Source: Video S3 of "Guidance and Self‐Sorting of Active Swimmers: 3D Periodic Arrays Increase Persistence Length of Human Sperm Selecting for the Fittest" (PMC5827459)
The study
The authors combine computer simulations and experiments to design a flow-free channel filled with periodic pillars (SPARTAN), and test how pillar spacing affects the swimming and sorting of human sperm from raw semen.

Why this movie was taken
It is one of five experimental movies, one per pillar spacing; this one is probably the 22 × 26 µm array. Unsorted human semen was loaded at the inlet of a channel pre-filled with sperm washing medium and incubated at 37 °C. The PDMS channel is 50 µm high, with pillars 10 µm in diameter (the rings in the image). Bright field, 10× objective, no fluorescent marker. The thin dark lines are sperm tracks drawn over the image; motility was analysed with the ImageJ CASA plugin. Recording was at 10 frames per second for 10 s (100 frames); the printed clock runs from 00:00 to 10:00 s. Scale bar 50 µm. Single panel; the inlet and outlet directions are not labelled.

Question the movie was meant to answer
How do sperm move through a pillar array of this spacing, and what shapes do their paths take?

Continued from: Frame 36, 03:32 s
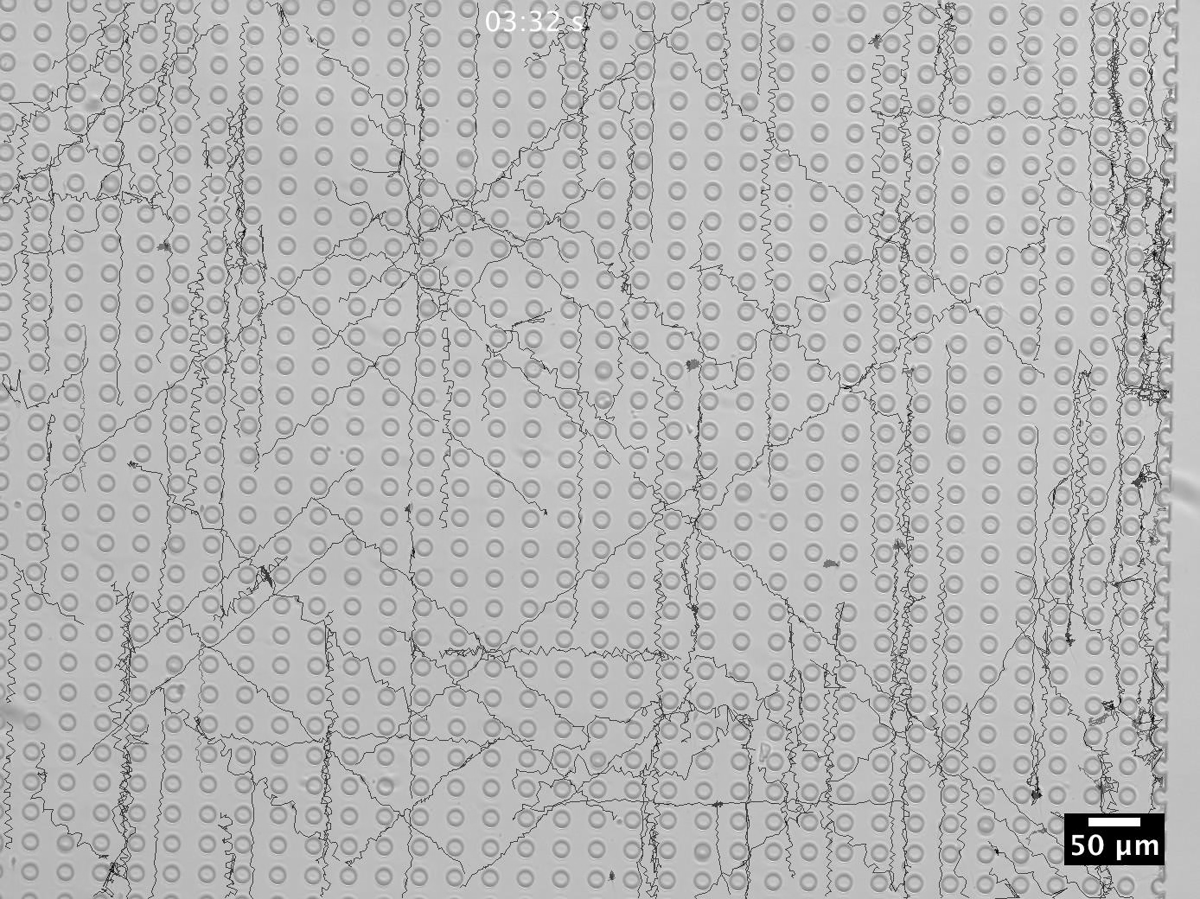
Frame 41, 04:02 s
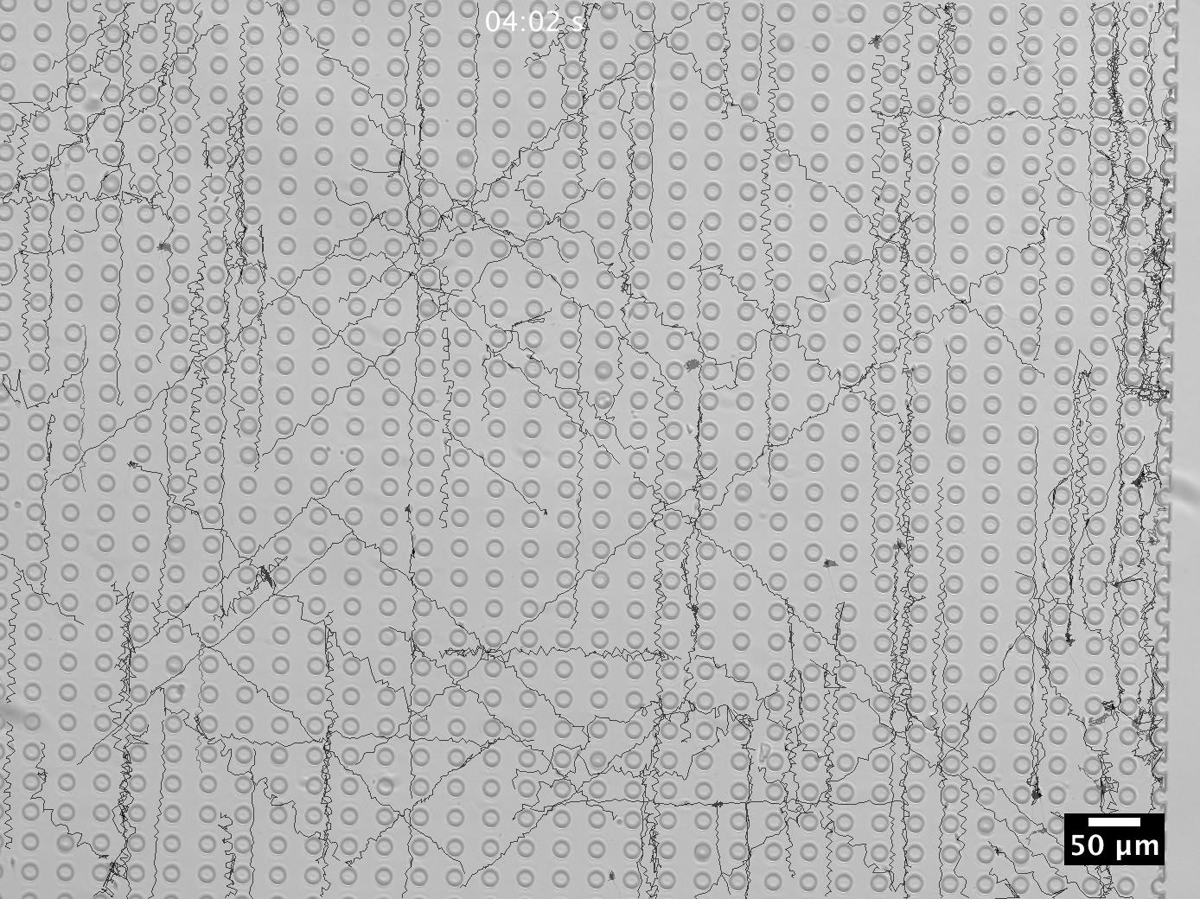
A held sperm in the open array shows that stopping does not mean a silent flagellum. Its head swings to and fro about one spot beside a pillar from frame to frame, and its tail changes shape behind it. The small dark patch around it is the record of these swings drawn by the tracker. Thrust is still being made, but the attachment turns it into wagging instead of travel.

Other sperm show that a course across the columns is possible in the narrower lanes. One swims nearly straight across in this interval, part of a run of about 240 µm at roughly 26 µm/s, while cells in another cross lane zigzag more and go slower. The narrower gap therefore neither excludes the head nor stops sustained progress. The scarcity of such swimmers would then reflect how often sperm enter or keep this heading, through pillar deflection or direction of arrival, rather than a physical block.

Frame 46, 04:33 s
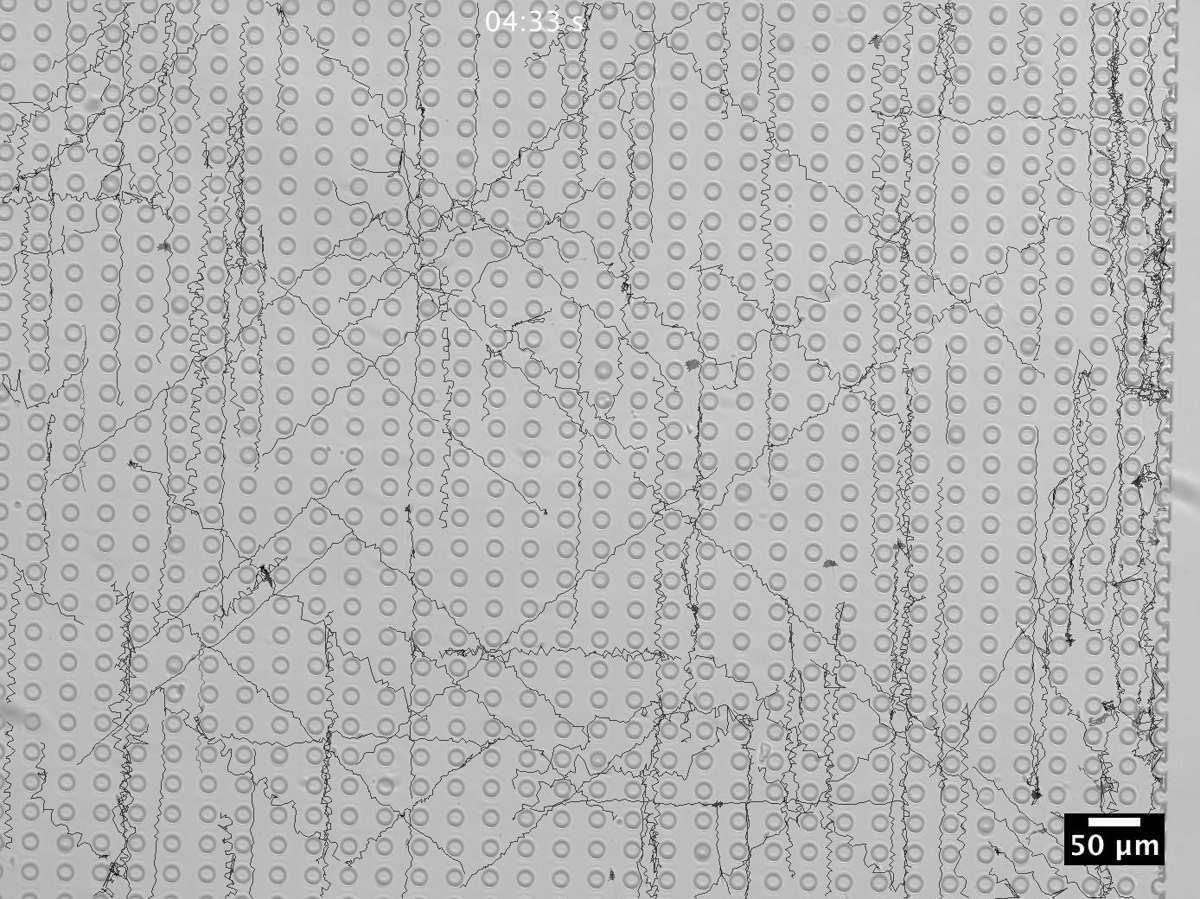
The sperm captured at a pillar about two seconds ago is still there, and it explains the short isolated lane path nearby. That path covers only about 75 µm because the cell swam it in under three seconds and then stopped. A short track here records a capture and does not come from a weakly swimming cell, so dividing its length by the recording time would badly underrate the flagellum.

Not every short path has this cause. The chamber is 50 µm deep and some sperm fade or darken as they pass, so a cell can also leave the focal plane while its flagellum keeps beating. Sperm whose paths cross may likewise have passed at different depths or times, without meeting. Around these cells the stream continues, with almost all moving sperm advancing the same way.

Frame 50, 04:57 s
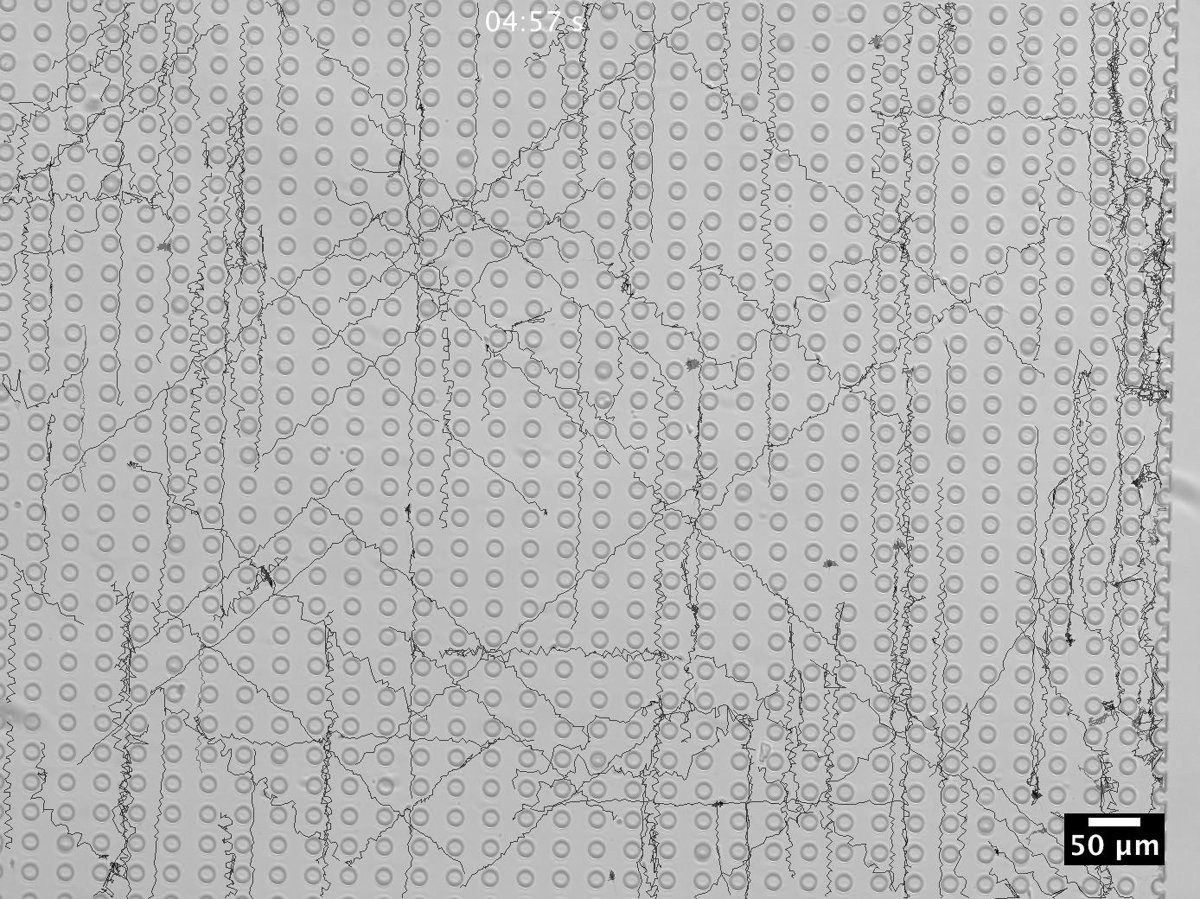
Lane swimmers tend to run along the flanks of the pillars, keeping off the centre of the lane. In about three quarters of lane tracks the head stays on average some 5 µm to one side of mid-lane, which leaves it only about 3 µm from the line of pillar surfaces. Few average near the middle. The row of pillars thus seems to act as an interrupted wall that the sperm skirts, crossing a gap and meeting the next pillar before it can wander far.

A pillar only 10 µm across is much shorter than a human sperm, roughly 50–60 µm long, so a single one probably gives a brief deflection rather than a surface to circle. No sperm tracked in the open array goes round one. A cell held close by the flow of its own beat, or by repeated steric contact, would leave the same offset, and the forces are not visible.

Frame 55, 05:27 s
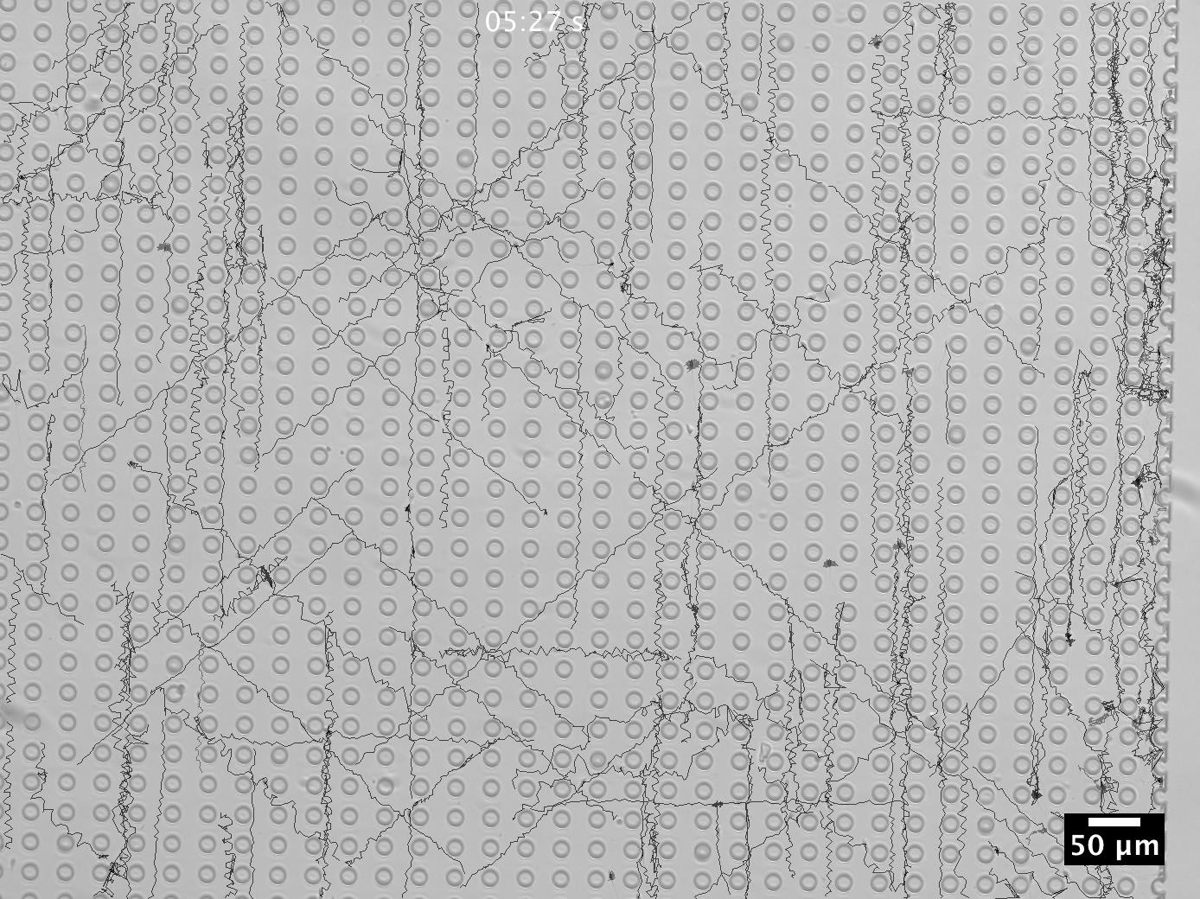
Near the side wall, one sperm leaves its lane. Its head turns through roughly 60°, and it heads for a recess in the scalloped wall instead of on down the channel. Wall attraction could draw the head in, or contact with the pillar beside it could have deflected it, and the contact itself is not resolved.

In the open array such turns are rare, and this bears on swimming mode. Most moving sperm make net progress, and even those that swing widely keep their heading past several pillars. In other work, hyperactivated human sperm, whose flagella bend deeply and asymmetrically after calcium entry, often thrash or turn sharply with little net progress. The long courses fit activated, progressive swimming better, with a more symmetric beat. This matters for the pillars' role, because brief contacts can probably keep a cell aligned only if its own beat does not keep turning it.

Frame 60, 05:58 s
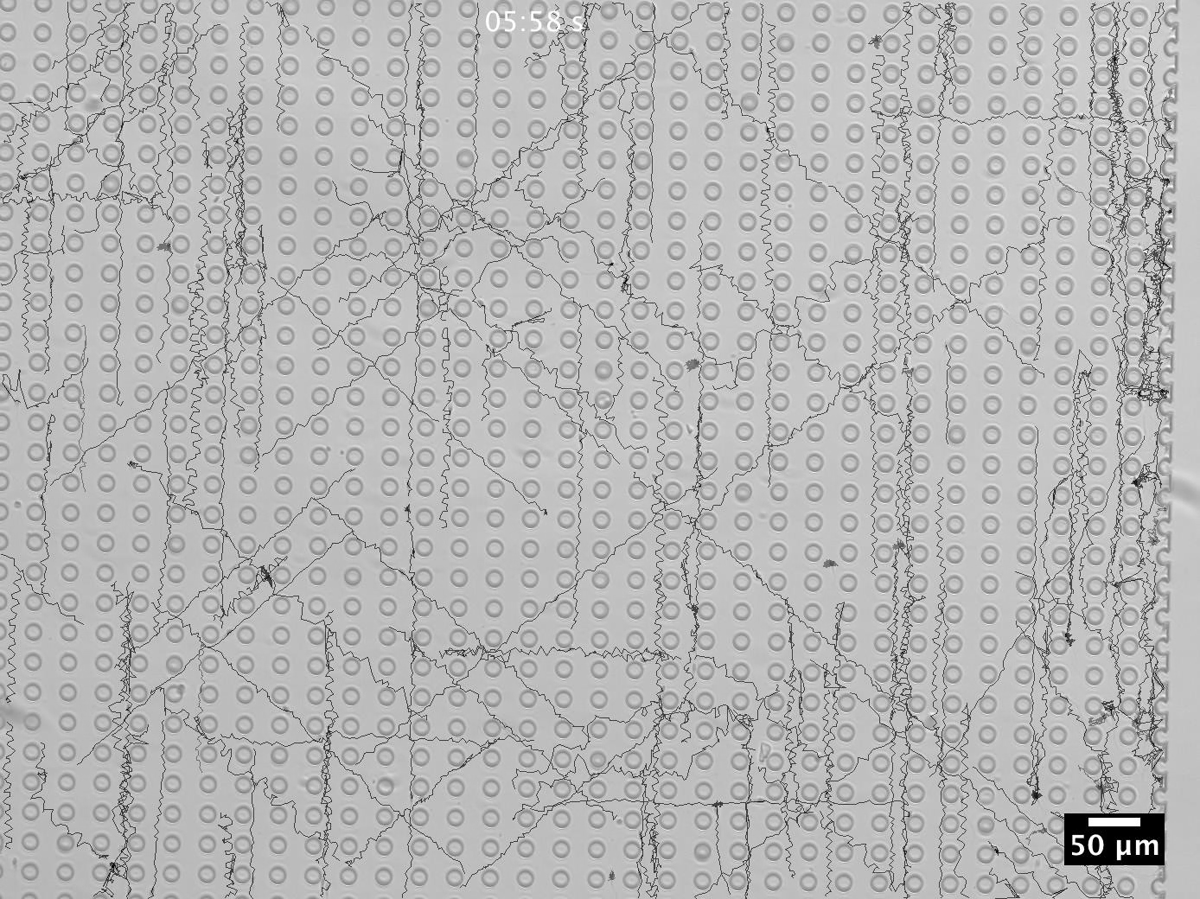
The sperm that left its lane reaches the scalloped wall and drives its head into a recess, where it stops with its tail trailing back into the channel. A recess curves toward the cell, so forward thrust presses the head in instead of sliding it along. In other work, bull sperm inside tightly curved droplets also push almost straight into the surface (PMC8187733).

Out in the array, lane use is uneven. At this moment about ten lanes hold two sperm each and a few hold four or more, while several of the same width are empty. The shared lanes contain separate cells that swim the same way, so the crowding is not just one cell tracked in broken pieces. Sperm may enter a lane by chance and then stay because the pillars limit sideways escape. Neighbouring cells could also align through the flow their tails create, but following at a distance would look the same.

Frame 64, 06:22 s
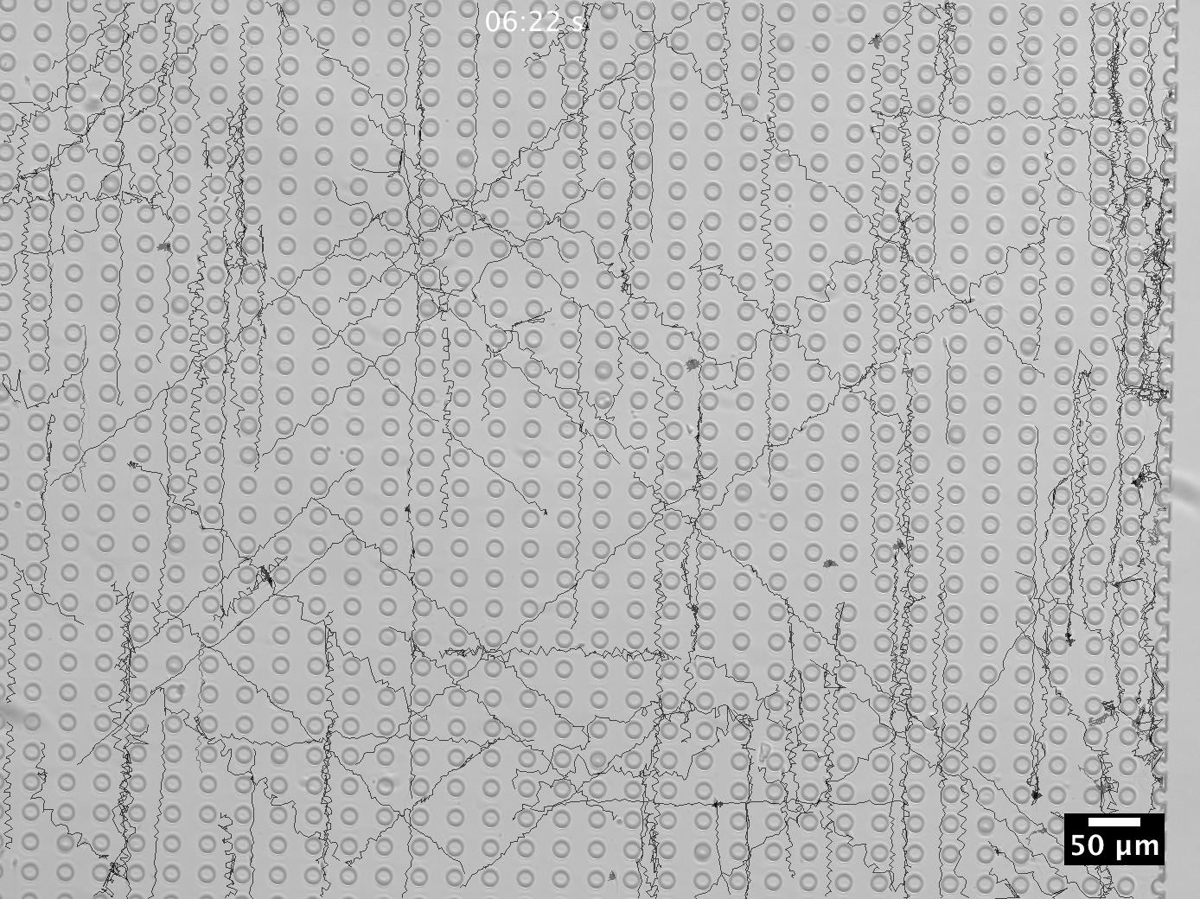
A second sperm comes to rest in the open array. It swims forward along its lane at about 25–30 µm/s and at about 06:10 stops level with a gap between pillars, with its head held and its tail still trailing behind. Another cell had swum across the columns through the same spot a second or so earlier without stopping, so the place does not block passage. Adhesion to the glass or to a pillar edge is a likely cause, but it is not visible.

The tangle beside the scalloped wall also needs more than one cell. Its longest strokes run back and forth across most of a column spacing, roughly 20 µm, and if each joined samples 0.1 s apart the cell would be moving at about 200 µm/s, beyond the usual range for human sperm. Several sperm heads beat side by side there in the first seconds, so those strokes probably join neighbours rather than follow one sperm bouncing off the wall.

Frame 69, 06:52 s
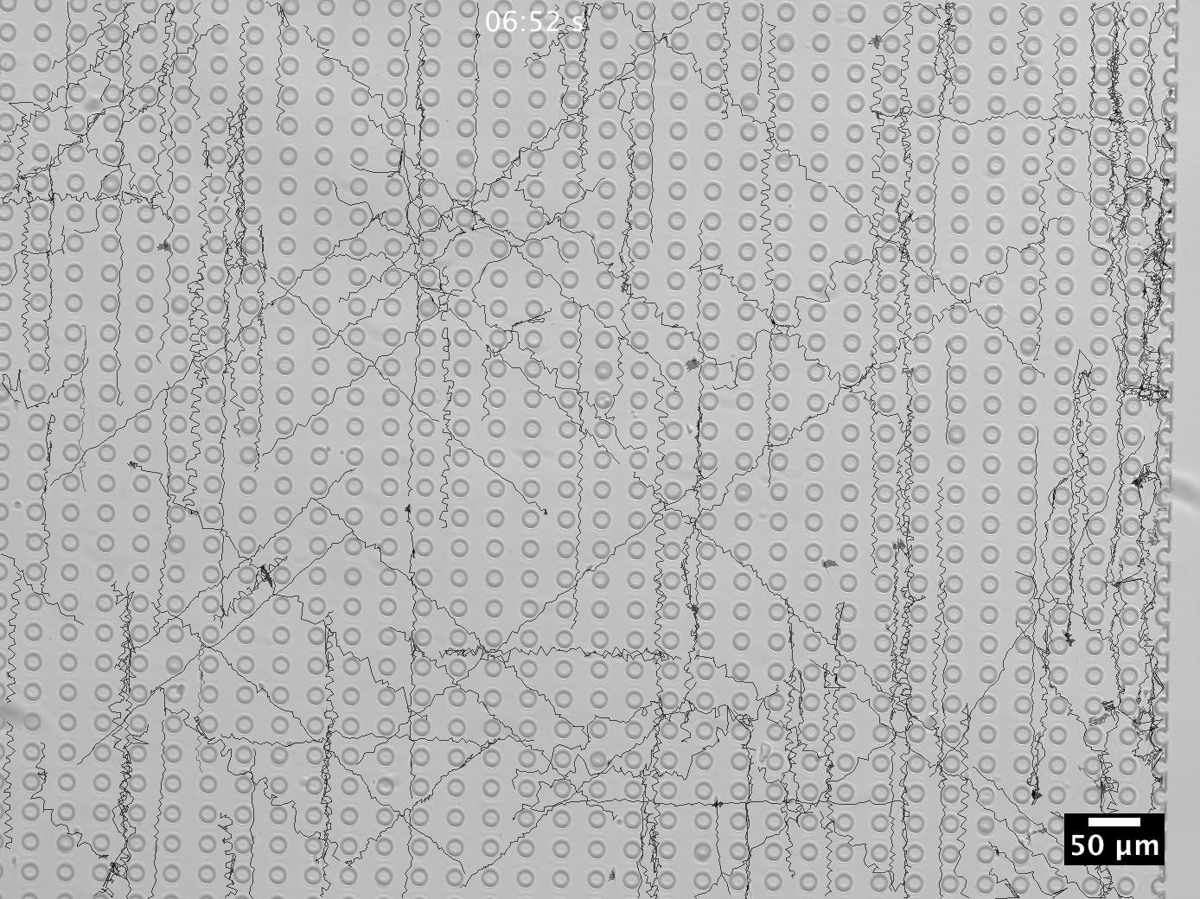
The sperm captured moments ago in the open array stays put, while the stream passes on either side at about 20 µm/s. Near the side wall, a sperm crossing the columns closes in on another swimming along a lane.

Head swing can be compared with progress in the lanes. A typical lane swimmer makes net progress of about 18 µm/s, while its head appears to swing at about 1.5 cycles per second, so each swing covers roughly 12 µm, or half a pillar spacing. The beat itself is probably much faster: held human sperm in other work beat at about 20 Hz (PMC5680276). Sampling every 0.1 s would fold such a rhythm into a slow zigzag, so the tooth rate should not be read as the beat. The swing could also be partly set by the pillars if a cell brushed each one in turn, but its rate does not consistently match one swing per pillar.

